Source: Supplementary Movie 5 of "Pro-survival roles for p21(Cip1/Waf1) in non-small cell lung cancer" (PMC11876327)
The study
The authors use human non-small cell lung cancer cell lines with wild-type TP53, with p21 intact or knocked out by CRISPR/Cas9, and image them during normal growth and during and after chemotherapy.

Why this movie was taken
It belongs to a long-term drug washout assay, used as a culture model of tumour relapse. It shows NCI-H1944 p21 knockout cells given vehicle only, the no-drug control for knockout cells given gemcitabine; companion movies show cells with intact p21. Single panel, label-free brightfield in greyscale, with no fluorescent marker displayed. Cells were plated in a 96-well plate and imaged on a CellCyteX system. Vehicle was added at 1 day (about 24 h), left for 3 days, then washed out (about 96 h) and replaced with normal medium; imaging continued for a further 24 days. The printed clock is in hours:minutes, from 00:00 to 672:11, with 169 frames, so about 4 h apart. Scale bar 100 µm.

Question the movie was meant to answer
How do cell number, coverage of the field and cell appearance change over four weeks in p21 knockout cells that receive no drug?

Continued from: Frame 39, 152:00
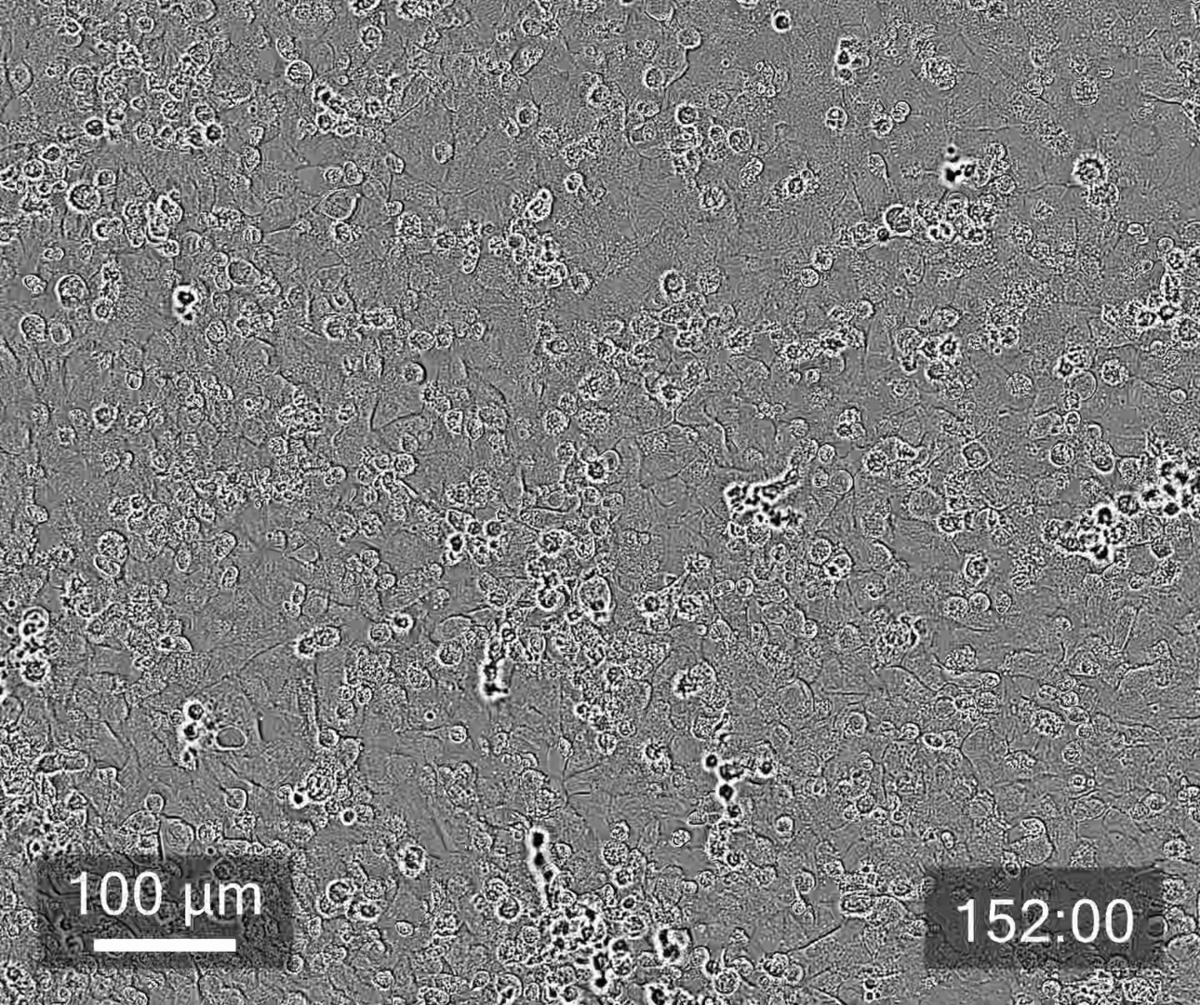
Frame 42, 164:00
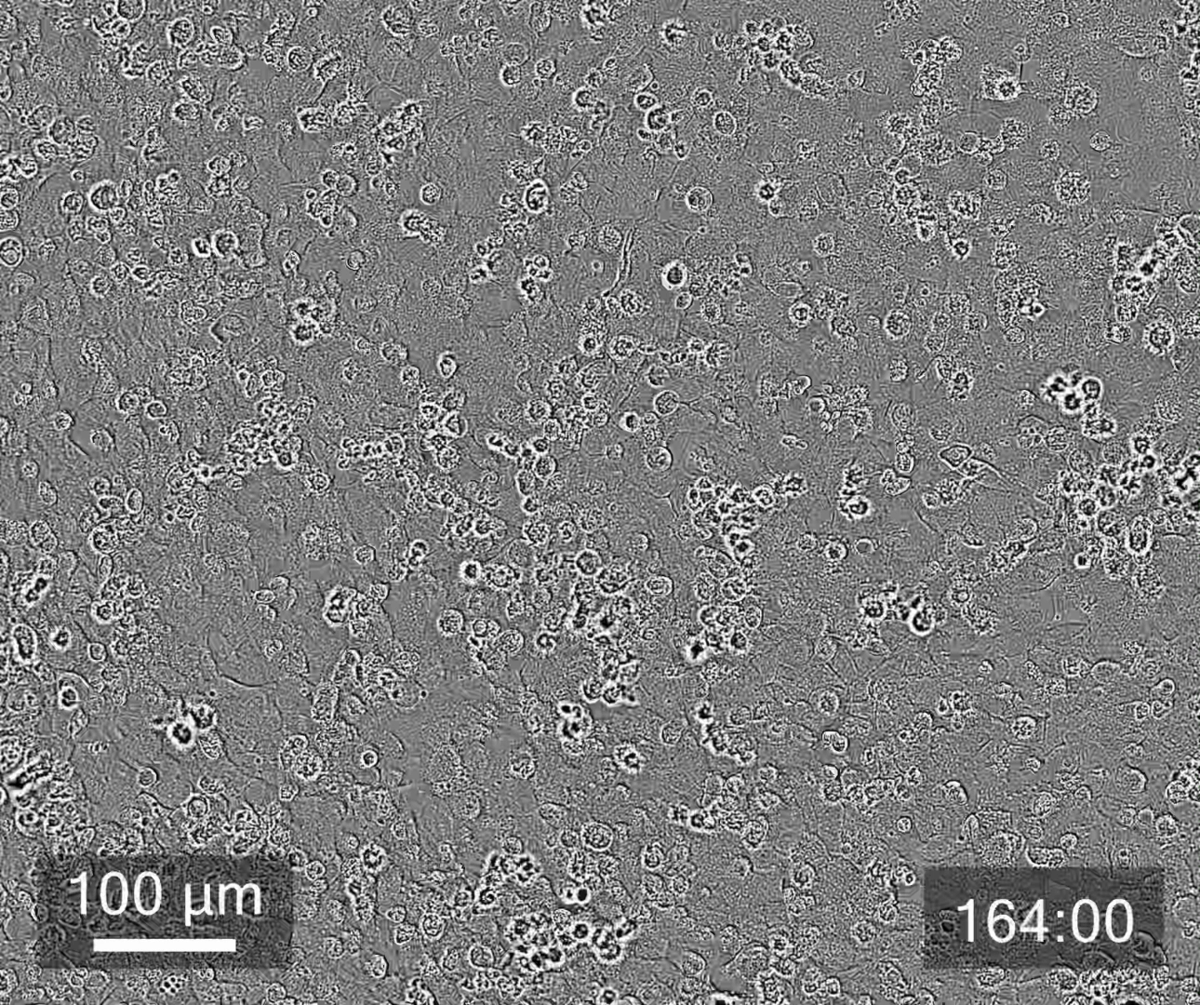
The knockout culture still looks like a crowded sheet with a mobile loose population, and its loose cells gather into broader groups without a clear net gain in number. The branched clump left of the right-edge group is gone by 156 h. The right-edge chain shrinks to a short compact row by then, widens into a mass by 160 h, and has a separate cluster above it by 164 h. Doubling by division cannot explain this speed, so drifting cells are probably being captured through weak cell–cell contacts.

Not all groups are equally mobile. Refractile cells above the scale bar and the bottom-edge clump occupy nearly the same places throughout, probably tethered to the layer, although members may exchange. Flat cells remain visible between the groups, so the rounding is not a wholesale collapse of the sheet.

About 68 h after the wash, shed cells may simply be collecting because nothing removes them. Falling nutrients or acidifying medium could add to rounding, but these frames cannot test that.

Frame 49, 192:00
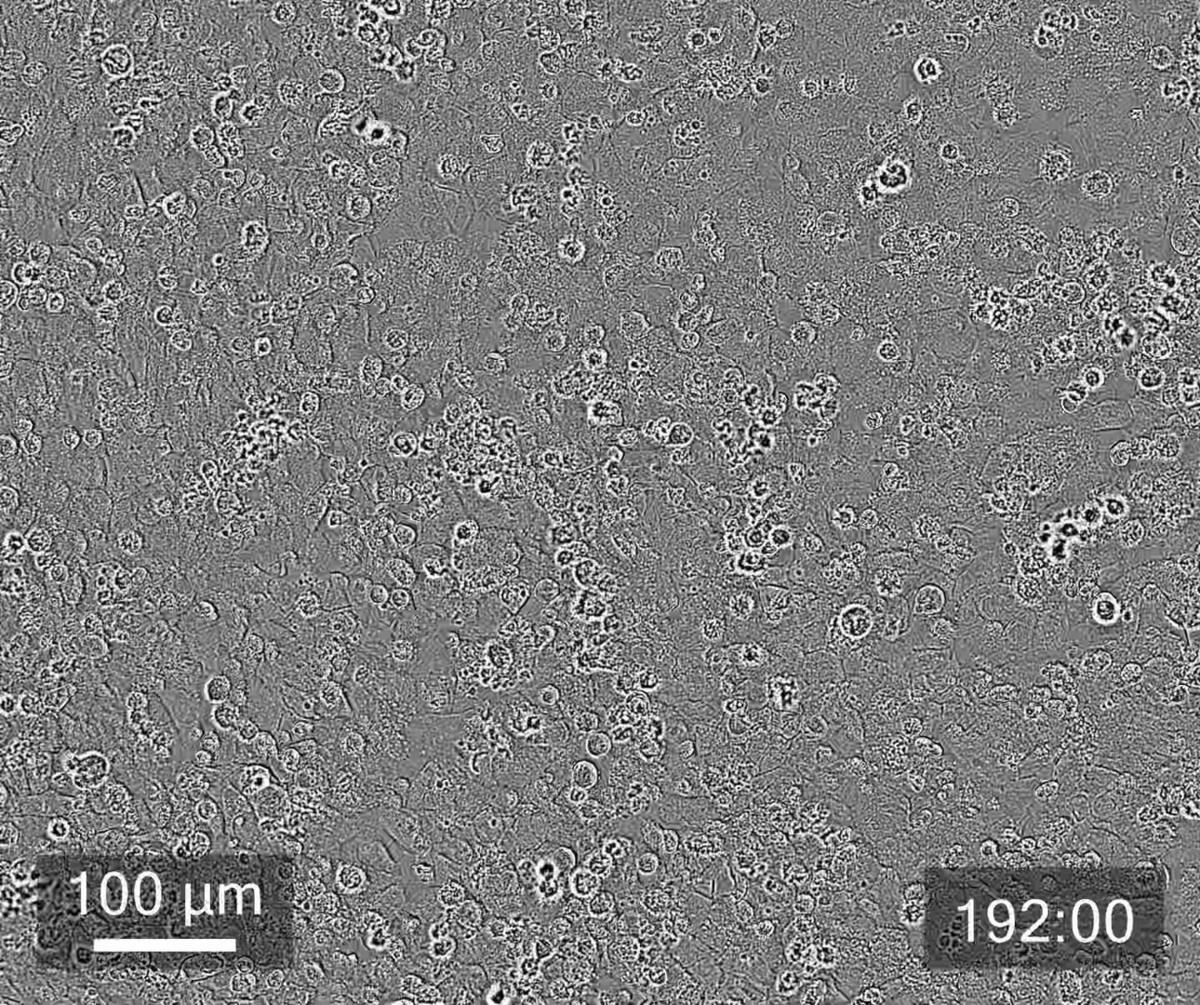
The knockout culture redistributes its loose cells from large bright clumps into smaller, more granular groups while the attached sheet stays nearly continuous, so the layer itself has not collapsed. The right-edge mass thickens by 168 h, compacts through 176 h, then loosens to a diagonal chain by 188–192 h. By 184 h a broad, granular group has replaced the bright chain above it. The clump above the scale bar is gone by 172 h, with only small groups there later, and the bottom-edge group dims and breaks up by 192 h, so my suggestion that both were tethered held only for a time.

Granular, less refractile round cells are now common between the remaining clumps, and the total of rounded cells does not visibly fall. The change is therefore more likely dispersal and settling of clumps, perhaps with some degeneration, than a large loss of cells. A smooth-rimmed round cell nearly 30 µm across, left of the diagonal chain, can be followed from about 180 to 192 h; it has a ragged margin at 180 h and a smooth one by 184 h. That is long for mitosis, so it may be swollen, stressed or arrested. Net cell gain is still not evident.

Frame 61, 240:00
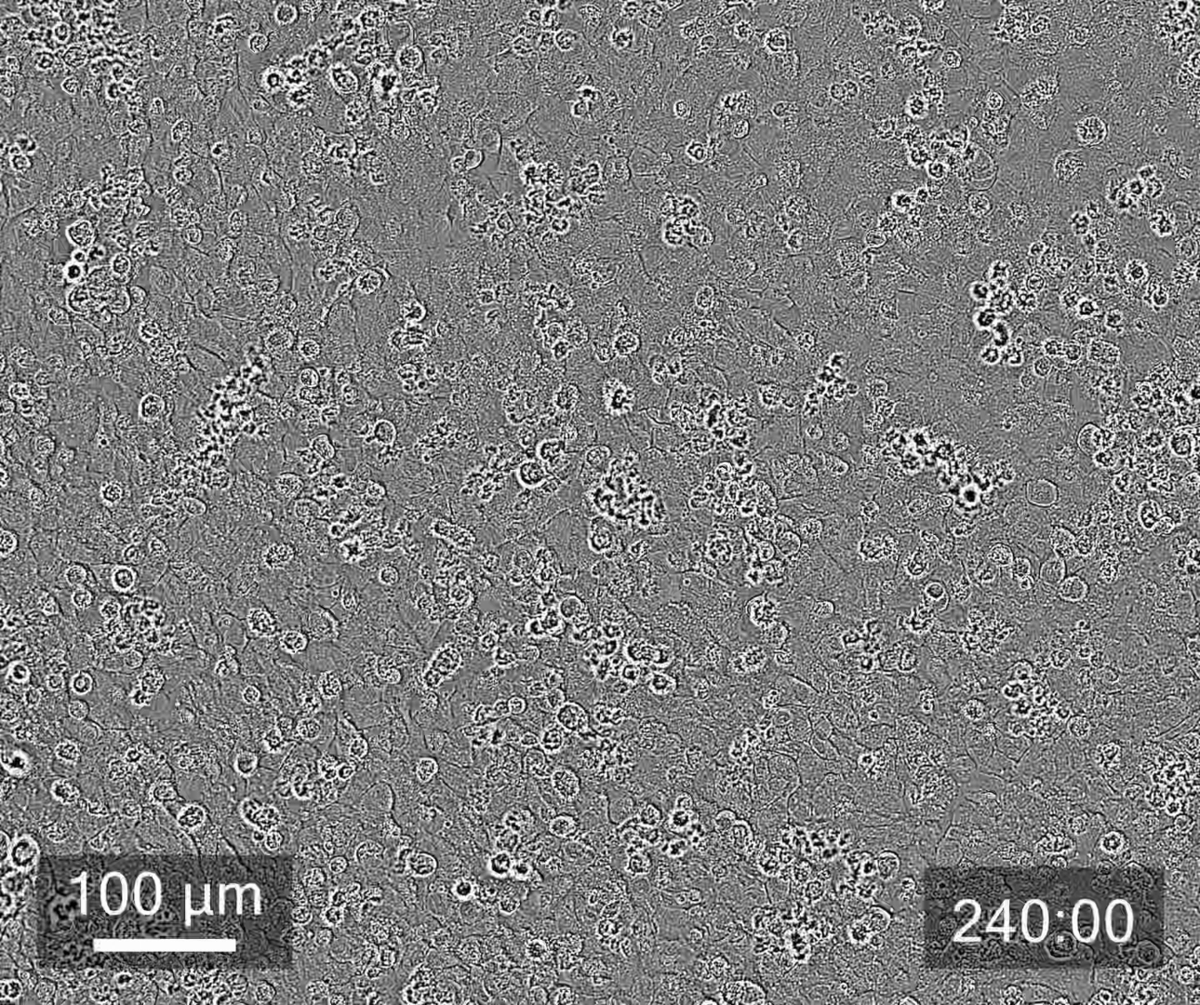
The knockout culture keeps forming and dispersing aggregates over an intact attached layer, with no lasting rise or fall in its loose population. The right-hand diagonal chain is gone by 200 h, but a new group gathers nearby by 208 h and stays through 240 h, tightening into a diagonal band. An elongated group left of centre keeps its place for all 48 h. Such persistence suggests that some aggregates are held on the sheet, perhaps as small multilayered foci, though their members may turn over. Elsewhere chains still form and disperse between frames, as expected of weakly attached cells. Clumps look boldest at 240 h, but sharper focus in that frame exaggerates the gain.

The swollen, smooth-rimmed round cell remains near its place until about 212 h, so it has stayed round for more than a day; it may be arrested, polyploid or slowly dying. About six days after the wash, flat cells with branched outlines still span the gaps between clumps. The culture therefore sustains its layer while loose cells persist, without clear net gain; continuing division balanced by shedding or death would fit, but slow turnover would too.

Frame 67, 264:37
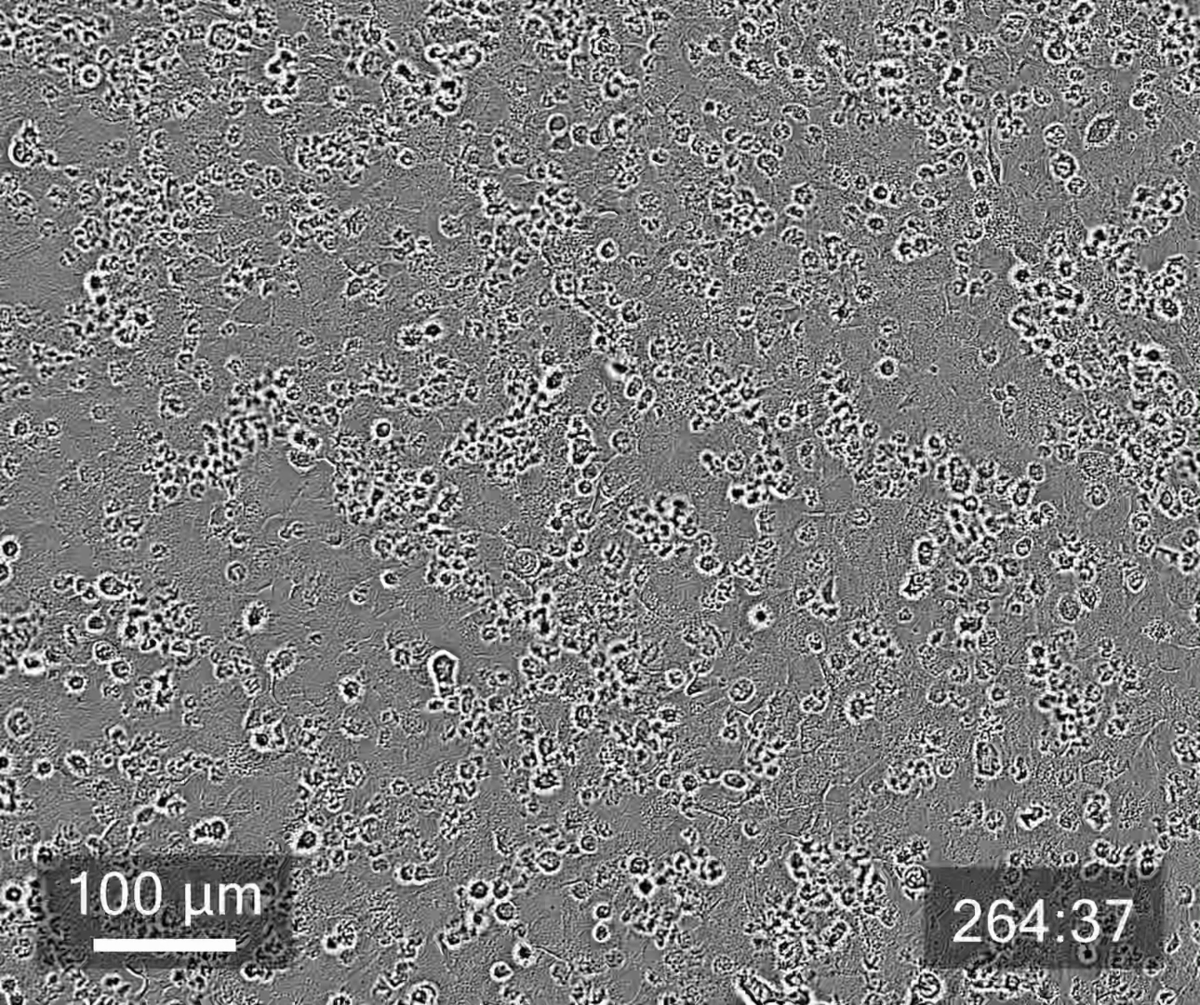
The knockout culture keeps its persistent aggregates through a slow phase, then looks abruptly different between 260 h and 264:37, probably with little true change in its cells. Up to 260 h the elongated group left of centre and the compact central group hold their places while their outlines shift, and the diagonal band to the right loosens and broadens. These groups remain recognisable at 264:37, which strengthens the idea that some foci are held on the sheet.

In that last step small, refractile round cells look far more numerous across the field, and smoother areas appear between them. Division cannot produce this in under five hours. Because the larger groups keep much of their arrangement, wholesale resuspension and scattering is also unlikely; a focal plane nearer the tops of the loose cells would sharpen their rims and hide the flat layer beneath. The late time stamp, seven days after the wash, suggests the plate was handled, perhaps for a medium change, and some weakly attached cells could have rounded or moved as well. Thin, elongated cells still cross some smooth areas, so those areas need not be bare. Whether the layer was truly lost in places depends on whether its texture returns.

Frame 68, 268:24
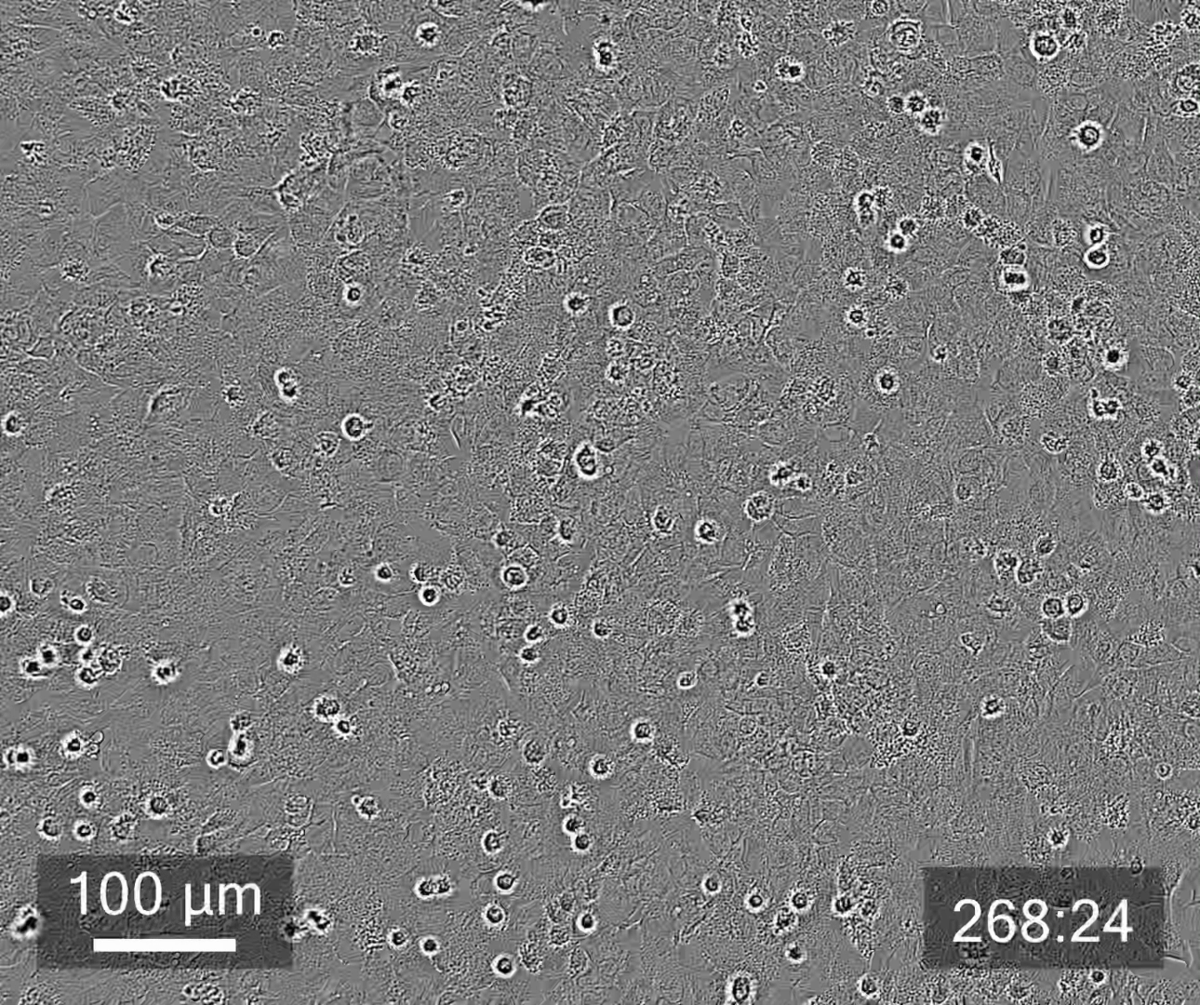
The knockout culture loses most of its loose population in under four hours, while an attached sheet remains. The crowded aggregates at 264:37 are nearly all gone by 268:24, leaving scattered single and paired round cells. A medium change around 264 h, seven days after washout, is the likely cause: fluid flow would carry off weakly adherent cells. Mass respreading is less likely, because the substrate beneath was already largely occupied, although some cells may have settled into the remaining granular patches.

Flat and elongated cells with fine borders now fill most of the field, including formerly smooth areas, so that smoothness did not mark lasting loss of the layer. The elongated and central groups have also disappeared, so I overstated their anchorage; they were persistent but removable.

Far fewer rounded cells therefore need not mean a burst of death or arrested growth. Some remaining pairs may be recently divided, but one frame cannot distinguish them from cells touching by chance. Whether aggregates rebuild will show if the layer still sheds or produces rounded cells.

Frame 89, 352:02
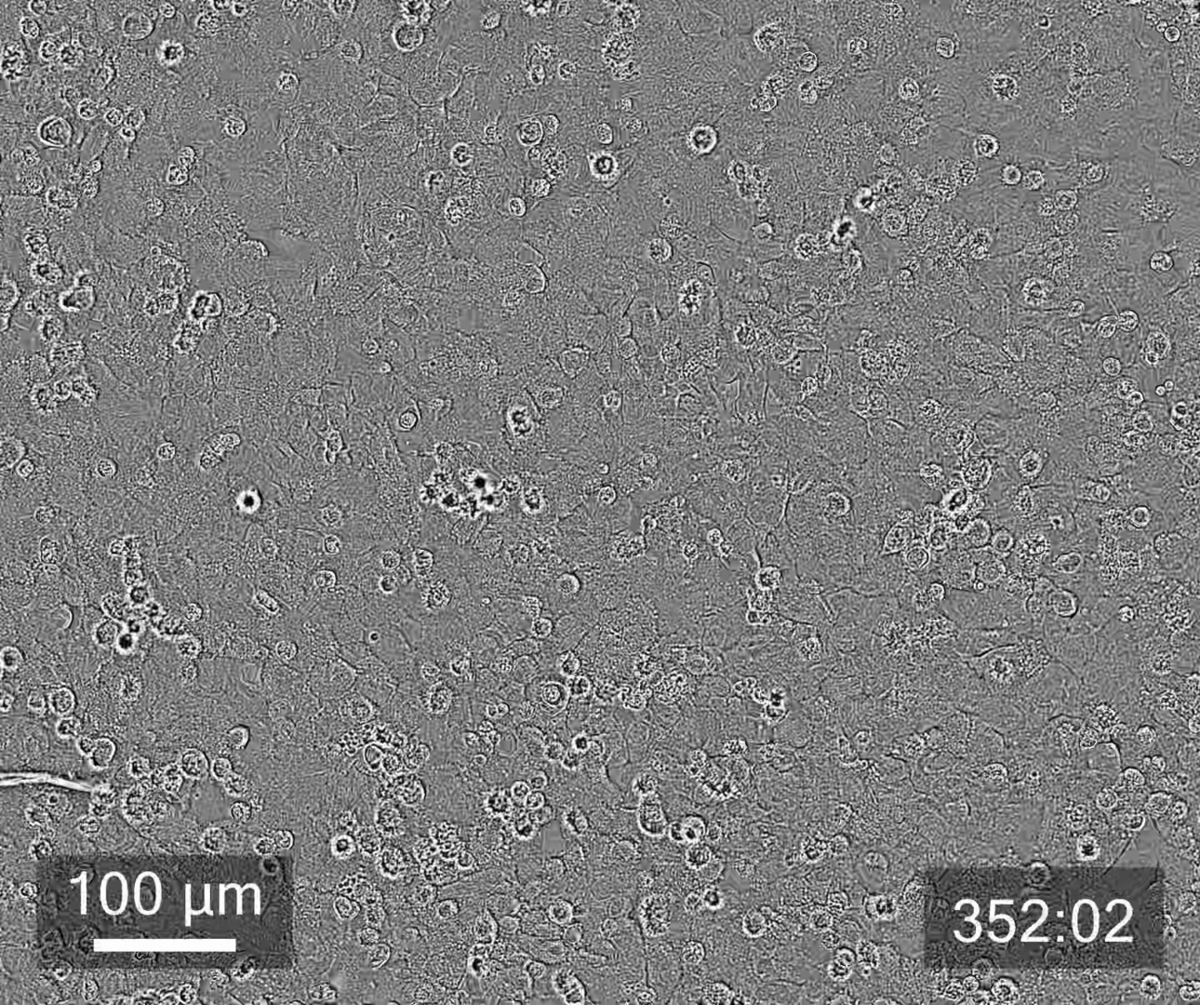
The attached knockout layer is again producing or collecting rounded cells, which answers the question left after the probable medium change. Loose cells are sparsest at about 280 h, when the sheet is still nearly continuous, so its survival did not depend on them. By 292–296 h many more single round cells are spread across the field; by 304 h some have joined into short chains and small clumps, and through 336 h these are densest in the lower half. The order, mostly singles first and aggregates later, supports capture of loose cells rather than clonal growth of each clump.

Return within about 30 h of the presumed refresh makes exhausted medium a less likely main cause of rounding. Crowding with continued division and shedding fits better, though drift from elsewhere in the well could contribute. By 352 h many round cells look granular and less refractile, from degeneration, settling or focus. Several are about 25 µm across, perhaps swollen or polyploid. Visible loose cells have increased since 280 h, but growth of the attached layer is not evident.

